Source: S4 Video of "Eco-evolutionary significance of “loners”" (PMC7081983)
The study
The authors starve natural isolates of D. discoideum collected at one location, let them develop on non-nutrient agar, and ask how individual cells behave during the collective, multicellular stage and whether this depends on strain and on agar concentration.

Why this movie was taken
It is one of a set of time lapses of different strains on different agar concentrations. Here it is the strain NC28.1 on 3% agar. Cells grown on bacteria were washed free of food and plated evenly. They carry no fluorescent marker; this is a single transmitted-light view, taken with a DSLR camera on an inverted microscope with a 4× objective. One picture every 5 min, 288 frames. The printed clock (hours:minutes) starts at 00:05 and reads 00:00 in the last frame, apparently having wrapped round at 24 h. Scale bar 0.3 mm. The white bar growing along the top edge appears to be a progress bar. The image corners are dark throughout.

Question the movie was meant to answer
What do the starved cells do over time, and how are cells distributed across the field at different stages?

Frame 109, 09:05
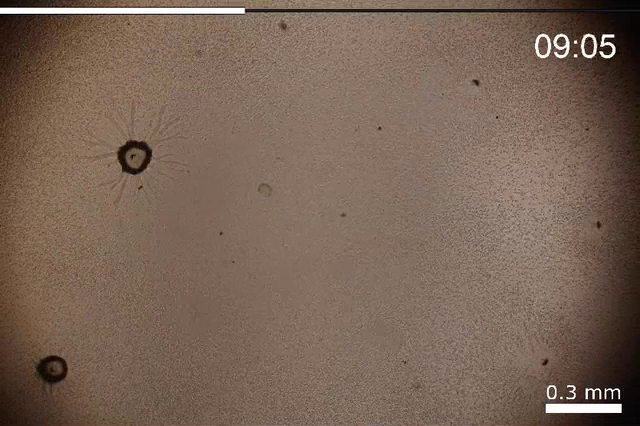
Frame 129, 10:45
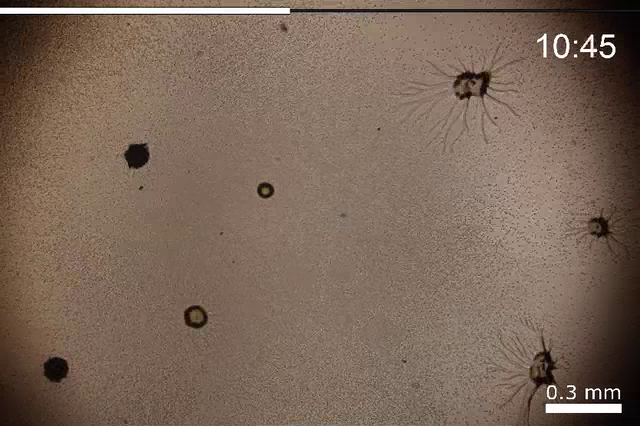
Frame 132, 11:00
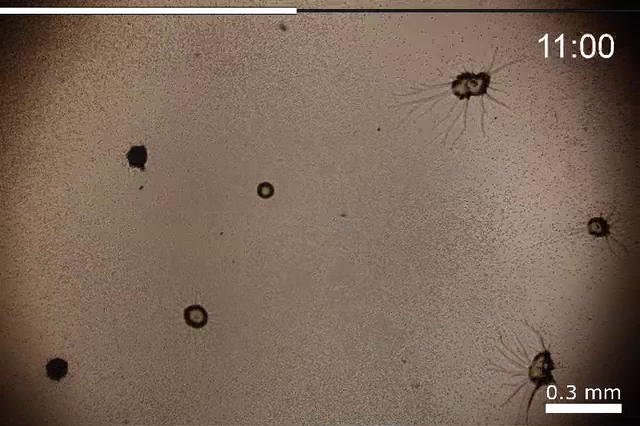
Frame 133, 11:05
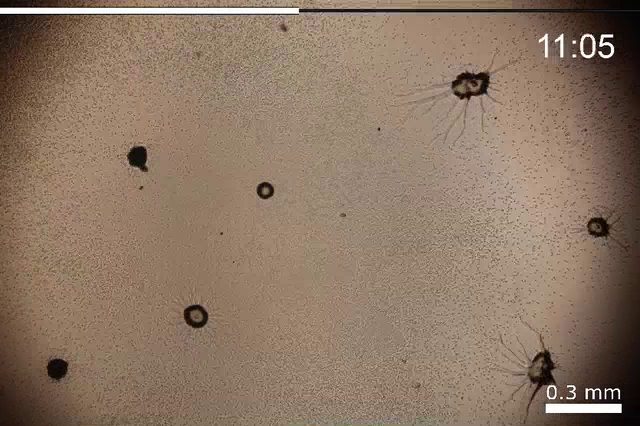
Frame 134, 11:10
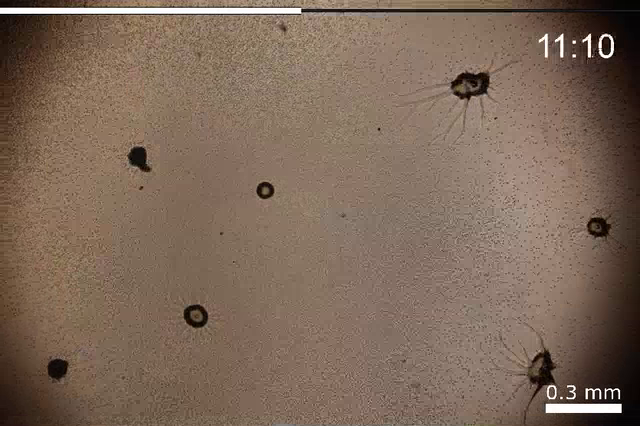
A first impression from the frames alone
Smaller aggregates appear to stay much longer at the mound stage. The large upper-left mound (about 0.14 mm) goes from mound to tip in about 3 h, and the upper-right mound shows a point about 2 h after loosely rounding. The smaller mid-field ring (about 0.07 mm) is visible from 08:55 but gains a point only by about 14:10, over 5 h later. The late disc (about 0.06-0.075 mm) is visible from 11:55 and raises a finger only at 20:00, about 8 h later. The smaller ring was among the earlier centres yet among the last to tip, so start time alone does not set tip time. A minimum mass for tip organisation, or a signal that accumulates with cell number, could explain this. The sample is very small, and first visibility may not mark the same stage in each.

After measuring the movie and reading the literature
Small slime-mould mounds: delay mostly a timing artefact
Two small cell clumps in this movie do take longer than most to sprout a tip, but much of the claimed gap comes from timing clumps from different stages, and across 25 clumps in four movies size does not reliably predict the time from first sight to tip; only a weak slowing of the last step remains, and it cannot be separated from late starting.

Starved Dictyostelium cells gather into a flat disc with a thick rim, fill it to an opaque mound, raise a tip and become a slug. The first reader proposed that small aggregates linger as mounds, perhaps because a tip organiser needs a minimum mass. I followed all eight aggregates here and 17 in three other movies. Scoring was by eye and unblinded; volume and cell number cannot be measured.

The slow cases are real but overstated. The large upper-left mound has a precursor at frame 80, well before frame 97, and tips at 132: 260 min. The small mid-field ring takes 320 min, an 88 µm aggregate 300 min, and the second largest about 300 min. One of eight, the late disc, is a clear outlier, with a 315 min ring stage. It enlarged from 144 to 308 px over about 3 h of that. Its finger at 20:00 is a poor landmark: the mound closes near frame 202 and its footprint shrinks to about a third before a finger lies down at 240-241. That it stood upright in between is inferred.

Across movies, size does not reliably predict onset-to-tip time: the smaller aggregate is slower in 44 of 74 within-movie pairs, r -0.34, p 0.14; without the late disc p 0.30. S2's eight aggregates all take 340-385 min. The smallest in S3 (57 µm) and S1 (66 µm) are the fastest there, although the first condensed from a leftover stream and both started late, so they are weak counter-examples.

Several results lean the other way. In the main movie 20 of 28 pairs, and in S2 19 of 28, have the smaller one slower. Contrast is lowest where the two slow discs sit, so their true onset may be earlier. The small ring had stopped growing by about frame 137 yet tipped at 170. A modest size effect is not excluded.

One weak regularity survives: from closure to tip, the smaller mound is slower in 51 of 74 pairs (r -0.54, p 0.016), but p is 0.088 without the main movie, and an automatic version gives p 0.10 or 0.025 depending on the size measure. Later aggregates are smaller (r -0.69) and lateness predicts this interval as well (r 0.55), so cause is untested.

The paper's passages, figures and close-up videos I looked at concern loner cells. The closest paper opened, on ampkα mutants, has small asynchronous aggregates, but restoring size did not restore synchrony. I judge the headline mainly a landmark artefact plus one late, slow aggregate.

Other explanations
1. True size effect on the last step (closed mound to tip), about 15%: smaller is slower in 51 of 74 within-movie pairs (19 faster, 4 ties), r -0.54, p 0.016, n 25 with main-H tip at frame 218; p 0.034 without H; 0.066 without S3-F too; 0.082 if H tip is 211, 0.088 without the main movie. An automatic version (closure to 70% footprint, n 24) gives r -0.40, p 0.10 against eye diameter, r -0.50, p 0.025 against its own area, and p 0.24 and 0.14 without the main movie; it misjudged S3-A, S3-B and S1-A closure and failed on main F. Counter-case: large S2-C (138 µm) takes 110 min.
2. Lateness rather than size, about 20%, not separable: later centres are smaller (r -0.69, p 0.003) and onset predicts closure-to-tip equally (r 0.55, p 0.016).
3. Minimum mass for a tip organiser, under 5%: no threshold is visible; mounds of 57 and 66 µm tip 200-220 min after onset, though in other strain/agar conditions and perhaps from advanced cells.
4. Pure imaging artefact, unlikely: mounds are unambiguous; contrast and compression shift onset only.

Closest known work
PMC5541345 (opened by keyword): ampkα-null cells make smaller aggregates that develop asynchronously, many not going beyond the mound. Same: small aggregates with uneven progress. Differs: a mutant with other defects; rescuing aggregate size did not rescue the asynchrony. It cites older size-mutant work (Hohl and Raper), not opened. Left as new: only the unproven wild-isolate trend in closure-to-tip time. PMC12711200 (abstract opening only): ammonia primes the tip organiser, not about size. PMC6478855 (abstract opening only): cAMP waves in mounds. Searches 21-27 and 35 returned no direct measurement of wild-type mound size against time to tip; they cover open titles and abstracts only, so absence is weak evidence.

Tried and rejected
Automatic half-peak-area onset: unusable where streams merge with mounds (negative ring durations). First automatic closure-to-half-area: S2 rho -0.93 (n 7, S2-A missing), main -0.63, S3 -0.46; several calls wrong (S3-A, S3-E, S1-A), not relied on, though it leans toward a size effect. Second automatic version: see rivals. Onset-to-closure against size: no stratified relation (rank sum +5.5, p 0.83). Onset time against onset-to-tip in main: rho 0.12, so the finder is right that start time alone does not set the delay.

